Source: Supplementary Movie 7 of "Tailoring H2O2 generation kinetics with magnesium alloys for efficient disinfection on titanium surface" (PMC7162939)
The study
The authors join titanium to magnesium alloys (pure Mg, Mg-3wt%Zn or Mg-3wt%Ca) so that hydrogen peroxide forms at the titanium surface. They test the metals on E. coli, and on zebrafish embryos as a toxicity model, looking at body shape, vessels, heart and liver. In the alloy tests, embryos are exposed for 2 h at 6 hours post-fertilization (hpf) and examined later.

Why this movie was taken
It belongs to a set (Movies 7 to 10) of hearts from a control embryo and from embryos incubated with the alloys. By the order of the list, this one is the untreated control; no label in the frames confirms it. It shows a living Tg(cmlc2:EGFP) zebrafish embryo at 72 hpf, with green fluorescent protein marking cardiac tissue. Single panel, fluorescence only. The frame interval, scale and orientation of the embryo are not given. For the study's heart-rate measurements, beats were counted over 15 s.

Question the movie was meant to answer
How does the heart of an embryo not exposed to metal look and move at this stage, as a reference for the exposed embryos?

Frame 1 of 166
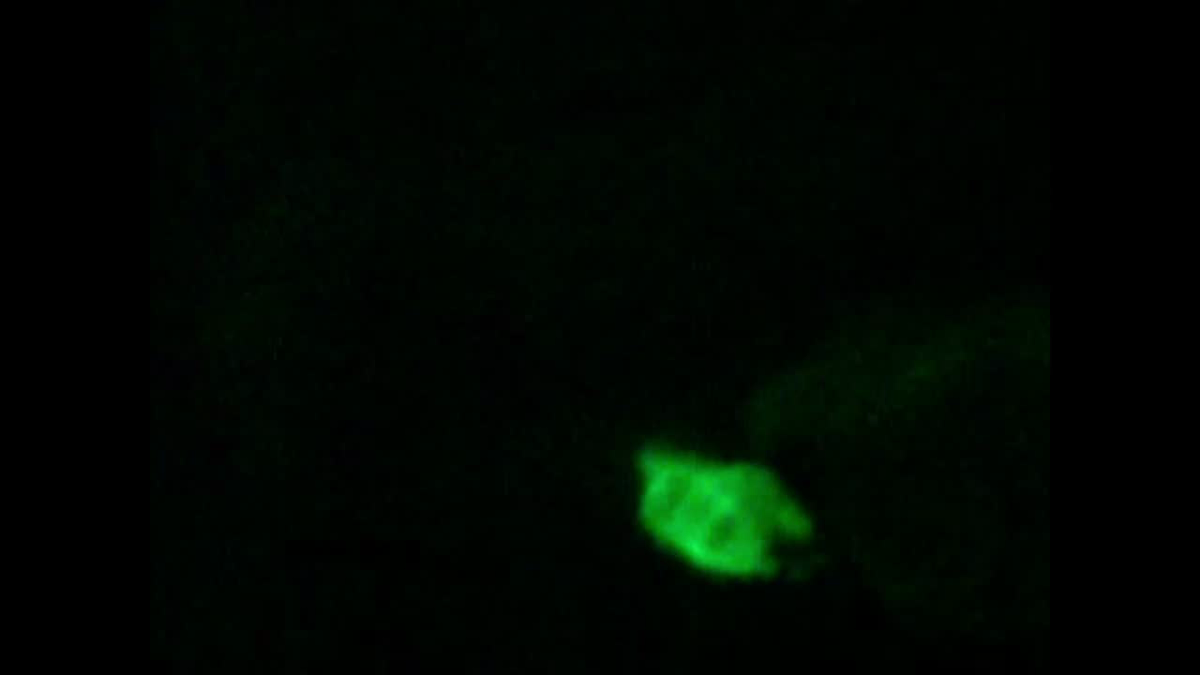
The embryo's heart at 72 hpf is a looped pump, and the cmlc2 promoter switches on EGFP in its muscle cells, so what shines is the myocardium of atrium and ventricle, not blood or endocardium. In zebrafish of this age, pacemaker cells at the venous inflow fire first. Excitation crosses the thin-walled atrium, pauses at the atrioventricular canal [PMC2430899], then sweeps the thicker ventricle, which ejects blood into the outflow tract, usually at two to three beats per second [PMC8284633].

The alloy tests put peroxide and metal near the embryo at 6 hpf, during gastrulation, before a heart exists. Damage to cardiac progenitors would therefore appear later as faulty looping, chamber size or rhythm. This embryo, presumably the untreated control, sets the reference.

Here the myocardium forms one compact, strongly labelled organ beside a faint haze that is probably yolk autofluorescence. The broader part away from the presumed yolk is probably ventricle, its dark patch being lumen or thinner wall. A second small dark patch nearer the yolk could be the atrioventricular canal or part of the atrium. The dimmer part, ending in a lobe and notch toward the presumed yolk, may be atrium and inflow, though overlapping chambers make this tentative. The organ is not drawn into a thin string, as severely defective hearts often are. One frame cannot reveal the phase of the beat.

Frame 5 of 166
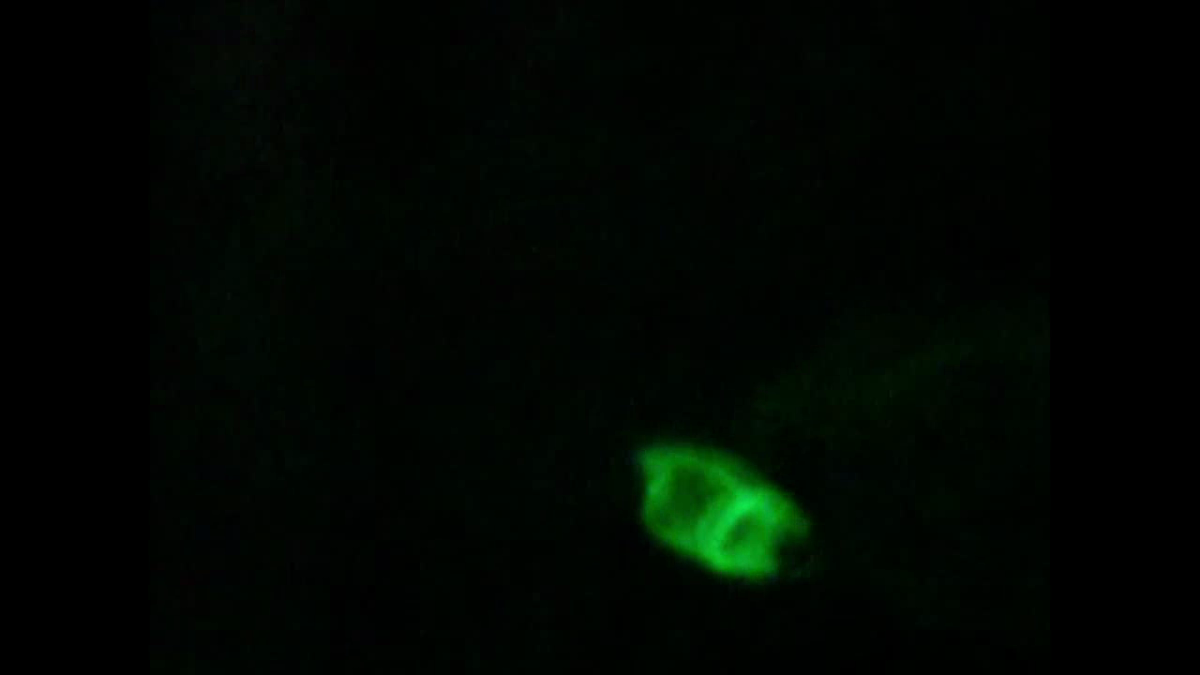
The heart passes from a compact state into one where the chamber farther from the presumed yolk is filling, so it is beating and its two chambers are changing out of step. That chamber, probably the ventricle, relaxes: its closely packed myocardium opens into a thin wall around a broad unlabelled lumen, as expected when blood enters. Meanwhile the dim bulge on the yolk side flattens and a bright-walled ring stands out there, then narrows to a slit while the ventricle stays open. This fits an atrium shortening and pushing blood onward, its myocardium thickening as it contracts.

The ring could instead be the atrioventricular canal seen obliquely, and tissue shifting in depth may add to the contrast. The opening is quick: the ring's dark centre is already a little wider at frame 2, while the ventricle is still narrow, and the ventricle is broad by frame 3. The next frame repeats that image, so the heart does not pause there.

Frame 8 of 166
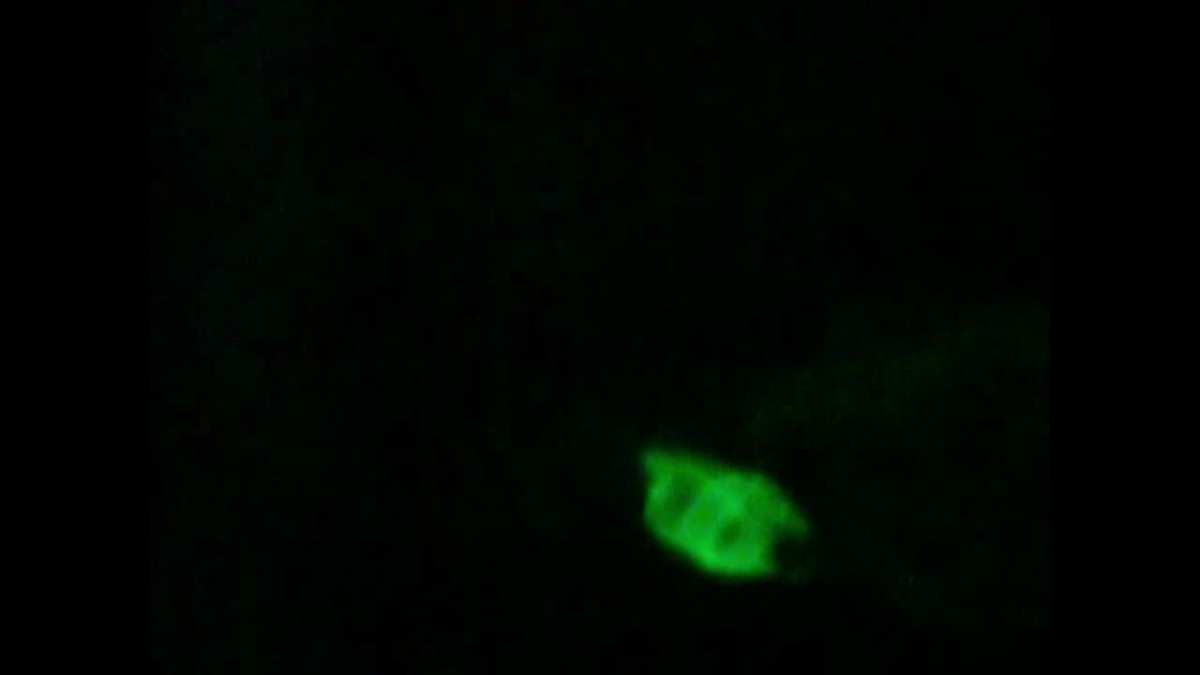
The ventricle now goes into systole as the atrium probably refills, so the two chambers swap roles. After one frame with almost no change, the ventricular lumen shrinks over two frames to a narrow dark pocket. Its outer wall flattens inward, and the myocardium between it and the ring spreads into a broad band. In zebrafish ventricle, calcium entering during the action potential activates the sarcomeres, and the shortening wall ejects blood; the blood itself is unlabelled here.

Meanwhile the yolk-side shoulder, flattened before, swells outward, as expected of a relaxing atrium taking in venous blood. Passive displacement by the contracting ventricle could add to this.

The ring's bright rim fades and its opening shrinks to a small spot, although an atrial lumen should enlarge during filling. That weakens my reading of the ring as contracting atrium, and favours the atrioventricular canal or overlapping chamber walls.

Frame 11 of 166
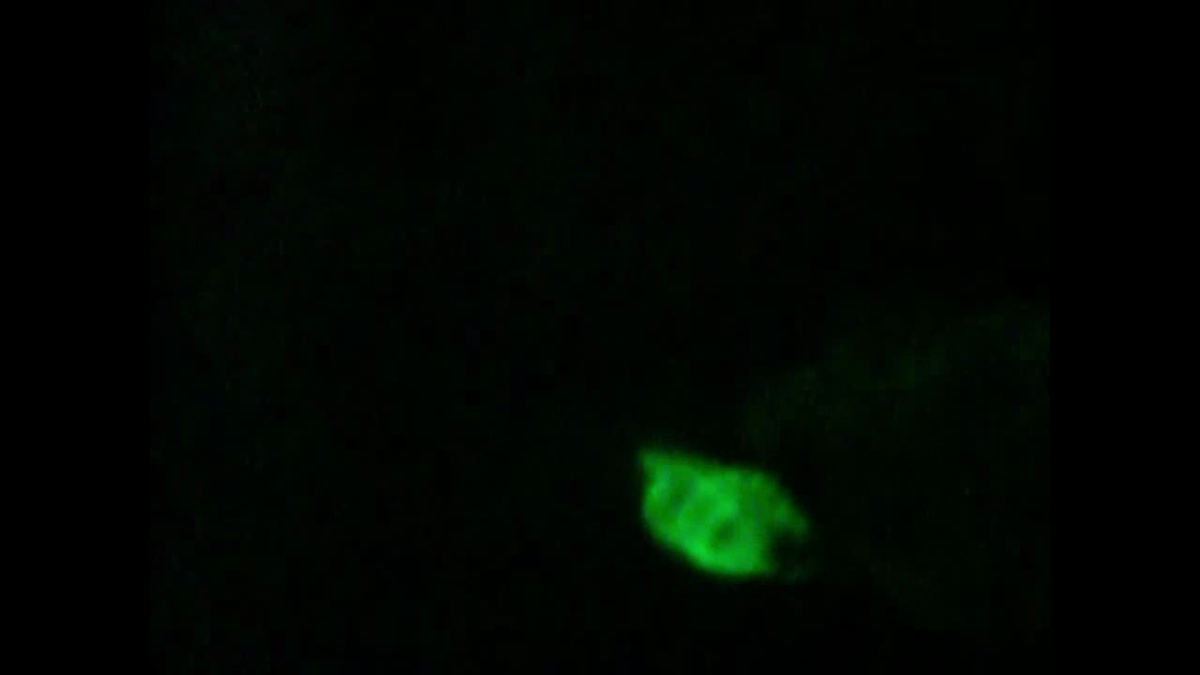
The ventricle is reaching the end of systole while the atrium goes on filling. After two frames that only repeat the last image, the ventricular lumen narrows further, from a dark pocket to a faint oblique slit. Its outer wall no longer moves inward and even shifts slightly outward. The last of the closing therefore probably comes from thickening myocardium and from the inner band, which moves a little toward the outer wall along with the small dark spot of the former ring.

On the yolk side, the dim shoulder rounds out a little more, as a thin atrial wall would when stretched by venous return. In other vertebrate hearts, a contracting ventricle pulls the atrioventricular junction toward itself and so helps the atrium fill. The shared shift would fit that if the spot marks the canal. The lobe nearest the yolk keeps its place meanwhile, so a slide of the whole heart is a less likely cause, though a slight rotation could look similar. The spot itself hardly changes size, so it is unlikely to be the main atrial lumen.

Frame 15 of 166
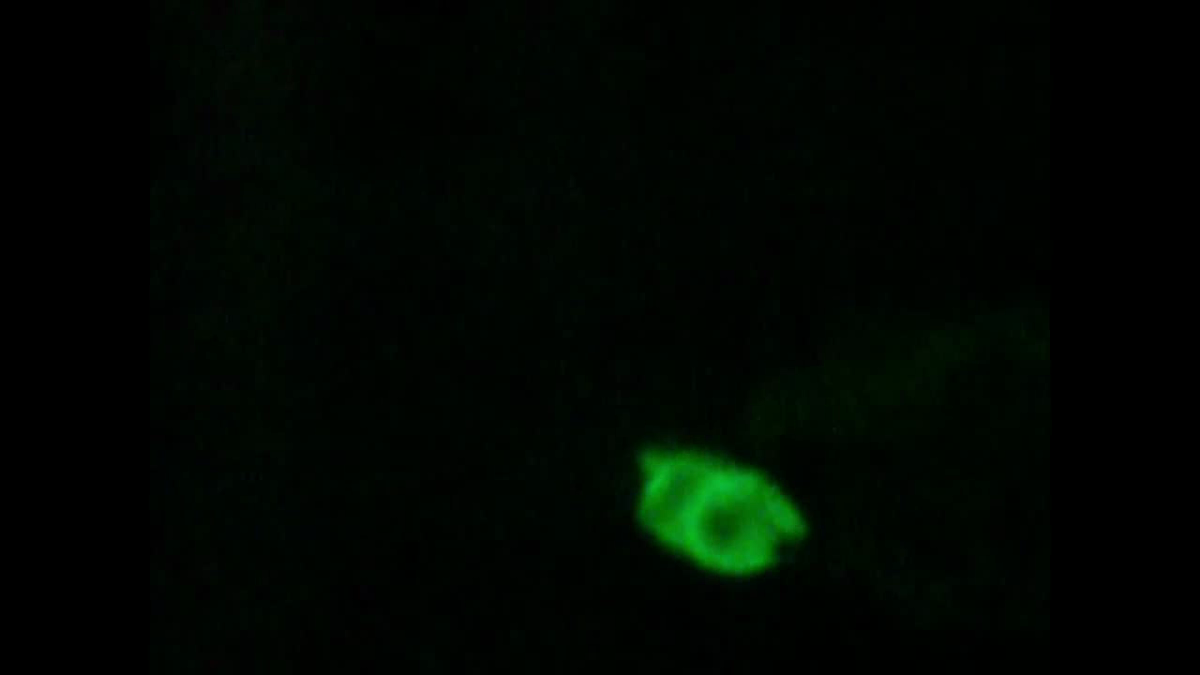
The heart starts another beat: the atrium probably contracts while the ventricle begins to relax. Through frame 14 the atrium only finishes filling, its shoulder rounding to its fullest while the ventricle stays nearly closed. Then the yolk-side bulge partly flattens, and a bright, thick-walled ring reappears around a broad round opening. The lobe at the presumed inflow brightens too, as expected if shortening cardiomyocytes pack more EGFP-filled cytoplasm into the light path. At the same time the ventricle's slit widens into a dark band and its outer wall stays slightly bowed out, which fits early filling, though the lumen is still far from its earlier width.

This state resembles frame 2, about 13 frames earlier, just before the ventricle opened, suggesting regular atrioventricular alternation; two beats cannot establish rhythm, and the rate needs the frame interval.

The opening's marked widening undercuts my argument that its steady size ruled out the atrial lumen. It may be atrial cavity encircled by contracting wall, or the canal opening or moving into view.

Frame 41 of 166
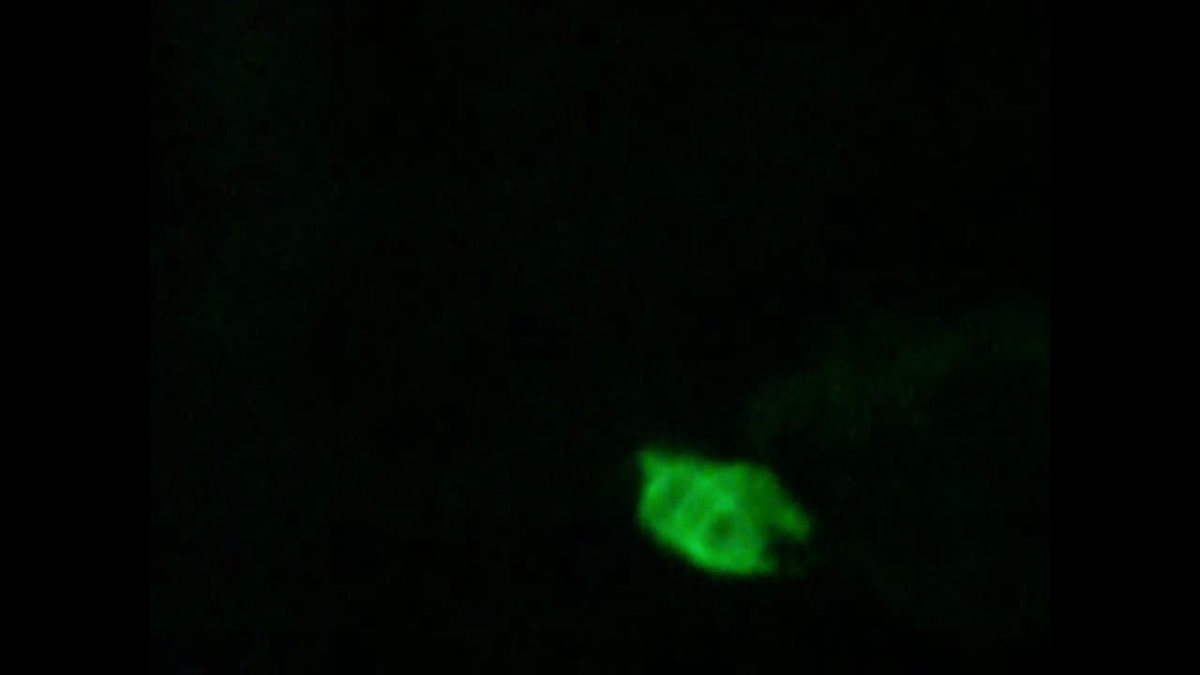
The heart keeps the same alternating beat and returns to nearly the same shapes, so the myocardium shows no lasting change. In the latest beat, the ventricle stays narrow while the atrial shoulder is full. Within about two frames it opens to a broad lumen as the shoulder flattens and the ring brightens, then empties over roughly five to seven frames as the shoulder swells again. Almost none of the ventricle's opening comes before the shoulder starts to flatten. This fits the zebrafish heart: in young adult fish the ventricle fills mainly during atrial systole [PMC5278526], and in embryos atrial contraction drives forward flow through the atrioventricular canal [PMC3751826].

At the current moment the ventricle is nearly empty and perhaps just starting to relax, while the atrium is distended.

The full beat takes about 13 to 14 frames. One atrial squeeze accompanies each ventricular opening here, consistent with one-to-one conduction, though rhythm over longer times is still untested.

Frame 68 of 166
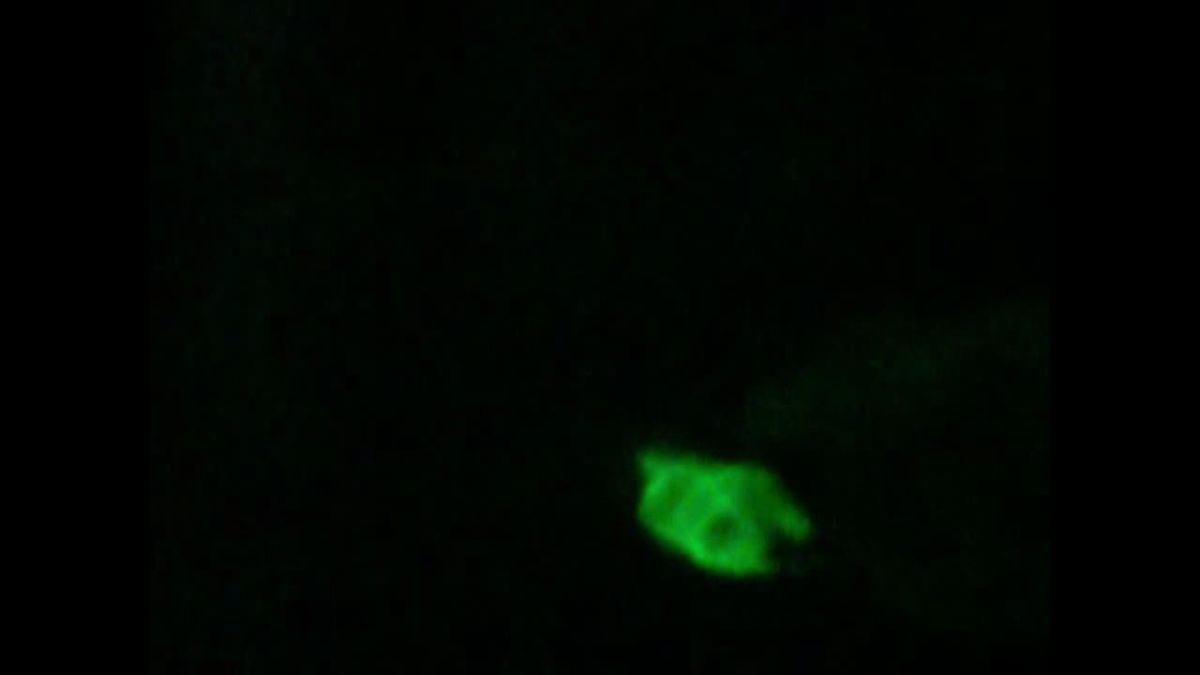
The heart keeps pumping with the same alternating beat, and its myocardium shows no lasting change. Matching shapes at frames 41, 55 and 68 give intervals of 14 and 13 frames, which suggests a steady rhythm, with one ventricular opening in each.

Within one beat, the atrial shoulder flattens abruptly, mostly within two frames, while the ventricle opens. The ventricle then empties more gradually as the shoulder refills, so EGFP-labelled muscle still shows one atrial squeeze per ventricular filling.

The ring's opening is wide only while the shoulder is flattening and the ventricle is filling. It narrows to a slit by the time the ventricle is broadly filled and stays small while the ventricle empties, becoming slightly rounder only when the atrium is nearly full again. An atrioventricular canal should behave this way, open to atrial outflow and closed during ejection, so that reading regains weight. A contracting atrium whose thickened wall rings its own shrinking cavity would also give the wide opening and then the slit, and a shift in depth or overlapping walls could add to either.

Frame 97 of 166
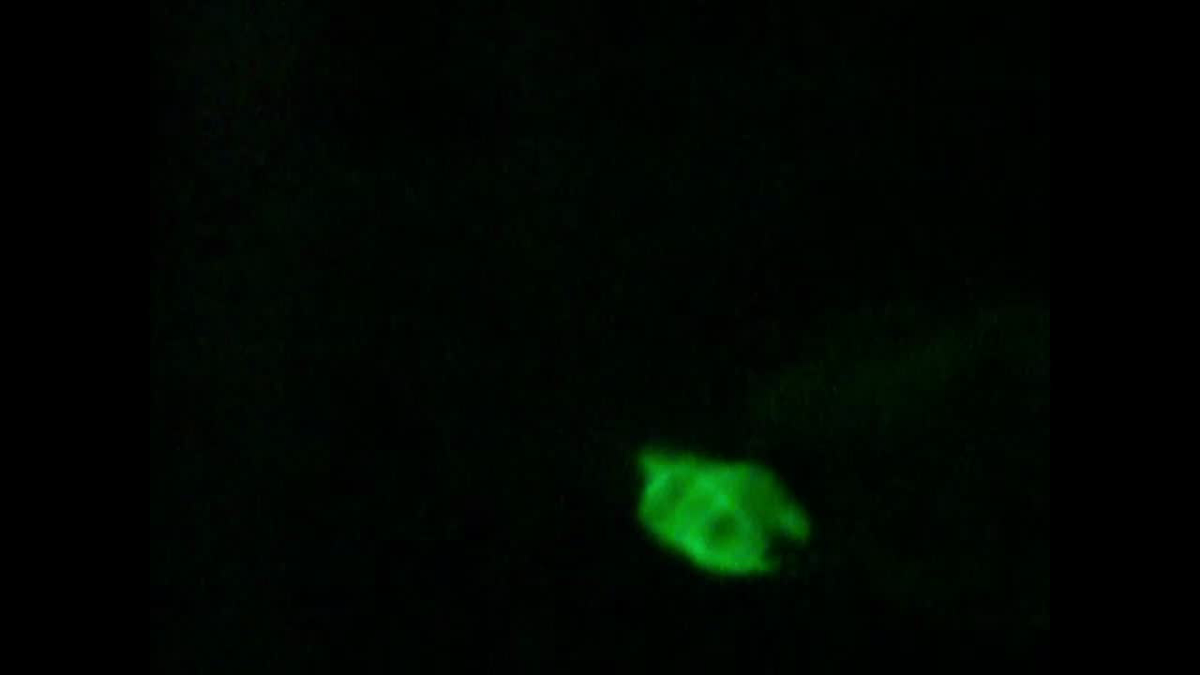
The heart completes about two more beats and returns to the same state, a nearly empty ventricle and a distended atrium, so its pumping holds without visible loss of contraction or chamber dilation. Matching shapes at frames 68, 83 and 97 give cycles of about 14 to 15 frames, given that the file shows a new image only about every second frame. Pacemaker firing therefore seems steady over this short stretch.

In the latest beat, the ventricle is already mostly open at frame 85, while the ring is still wide, and is broadest at 87, when the ring has narrowed, as expected if the atrium passes its blood forward. The ventricle then empties over roughly five to seven frames, more slowly than it filled, while the atrial shoulder swells again.

If the ring is atrium, its sudden widening has a possible explanation: a distended atrium lays thin, EGFP-labelled walls across its own cavity, probably veiling much of the lumen. Contraction would gather that myocardium into a thick rim and expose the cavity. Ventricular muscle moving off the light path could do the same.

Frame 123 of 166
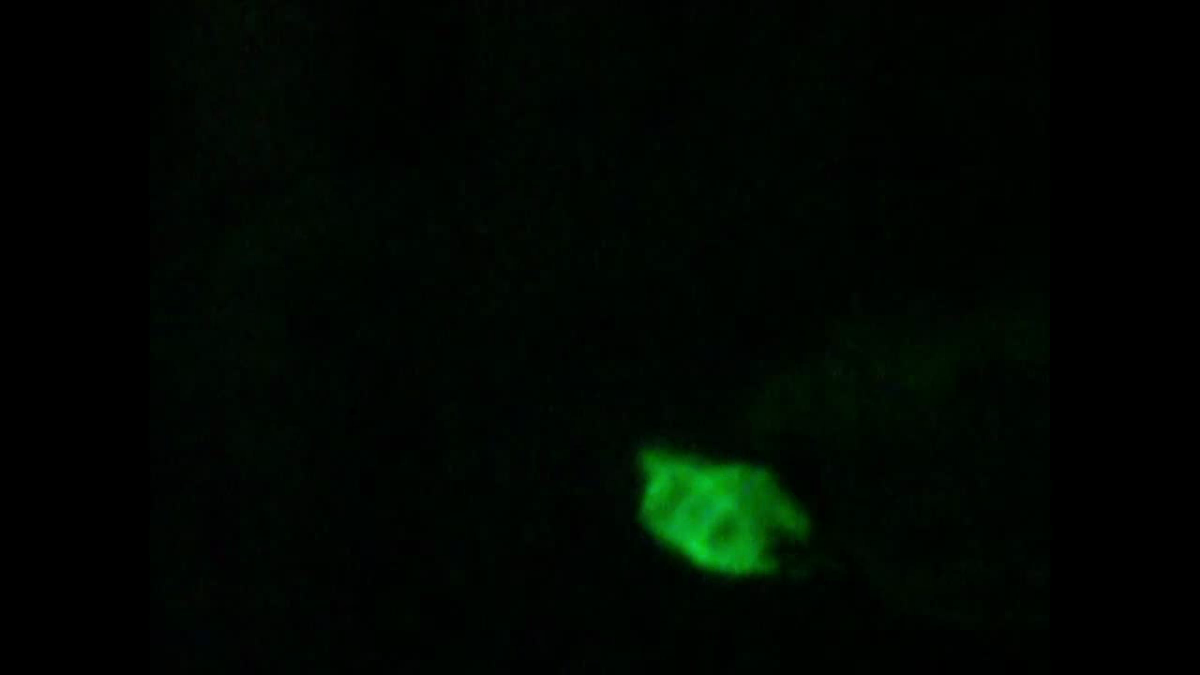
The heart is still running the same alternating beat at about 14 frames per cycle, with no visible loss of contraction or dilation of a chamber. Frame 111 matches frame 97, and frame 123 matches frame 109, so the present heart sits roughly two frames earlier in the cycle than at frame 97: the ventricle is nearly empty and the atrium is close to full.

That small offset shows the start of atrial systole. At frames 97 and 111, the lobe at the presumed inflow is brighter and more sharply defined than at 109 and 123, while the atrial shoulder is still rounded; within two frames of 111 the shoulder flattens and the ring forms. Inflow muscle may therefore shorten before the rest of the atrium, as expected if pacemaker cells there fire first. The evidence is weak, because the ring's dark centre and the ventricle's outer wall also begin to change slightly by frame 111, so the lobe is not clearly alone in moving. Filling or tissue shifting in depth could also brighten it.

The ventricle is broadest about two to three frames after the ring appears, then empties as before.

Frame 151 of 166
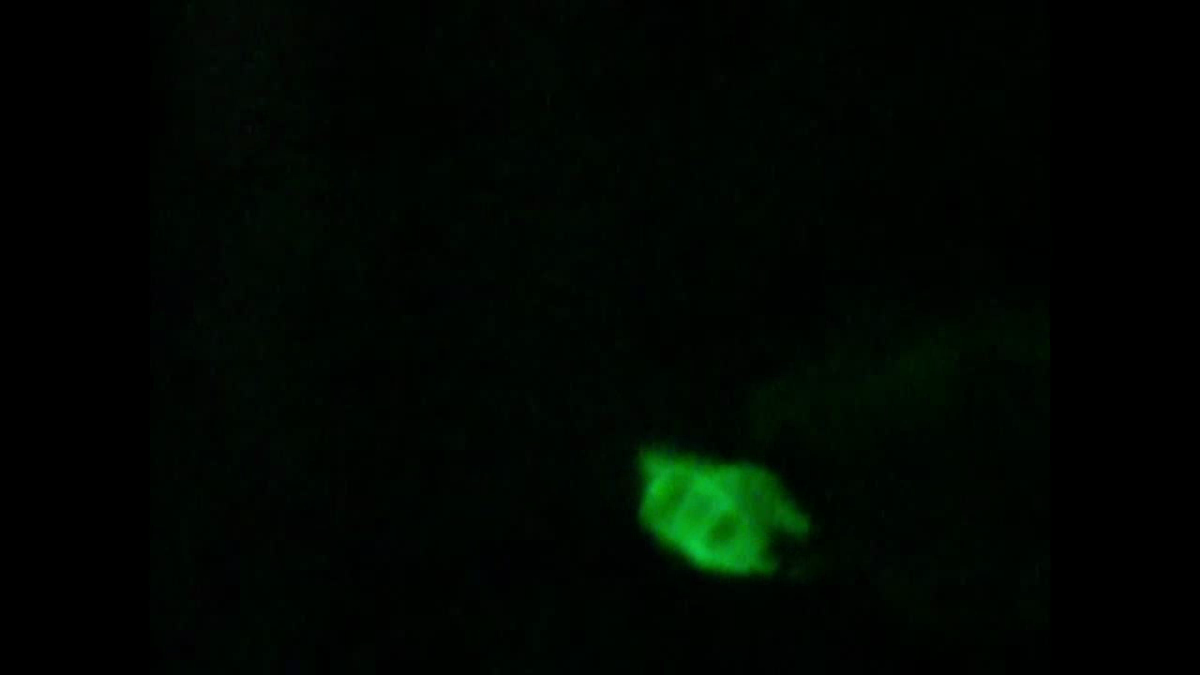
The heart holds its regular pumping state, with no visible loss of contraction, chamber dilation or skipped beat. Frames 123, 137 and 151 match closely, giving two further cycles of about 14 frames. At this moment the ventricle is nearly empty and the atrium nearly full.

Most of the ventricular filling comes early in the atrial squeeze. Within two frames of 139 the atrial shoulder collapses, and by 141 the ventricular lumen is almost at its broadest while the ring's opening is still wide. The ring then narrows to a slit by frame 144 with little obvious further ventricular widening. The collapsing shoulder probably delivers much of the blood first, perhaps helped by recoil of the relaxing ventricular wall; EGFP in muscle cannot separate these. The ventricle again empties more slowly, through frames 145 to 151, while the atrium refills.

If this is the control, exposed hearts should be judged against this steady, one-to-one alternation and full ventricular opening.

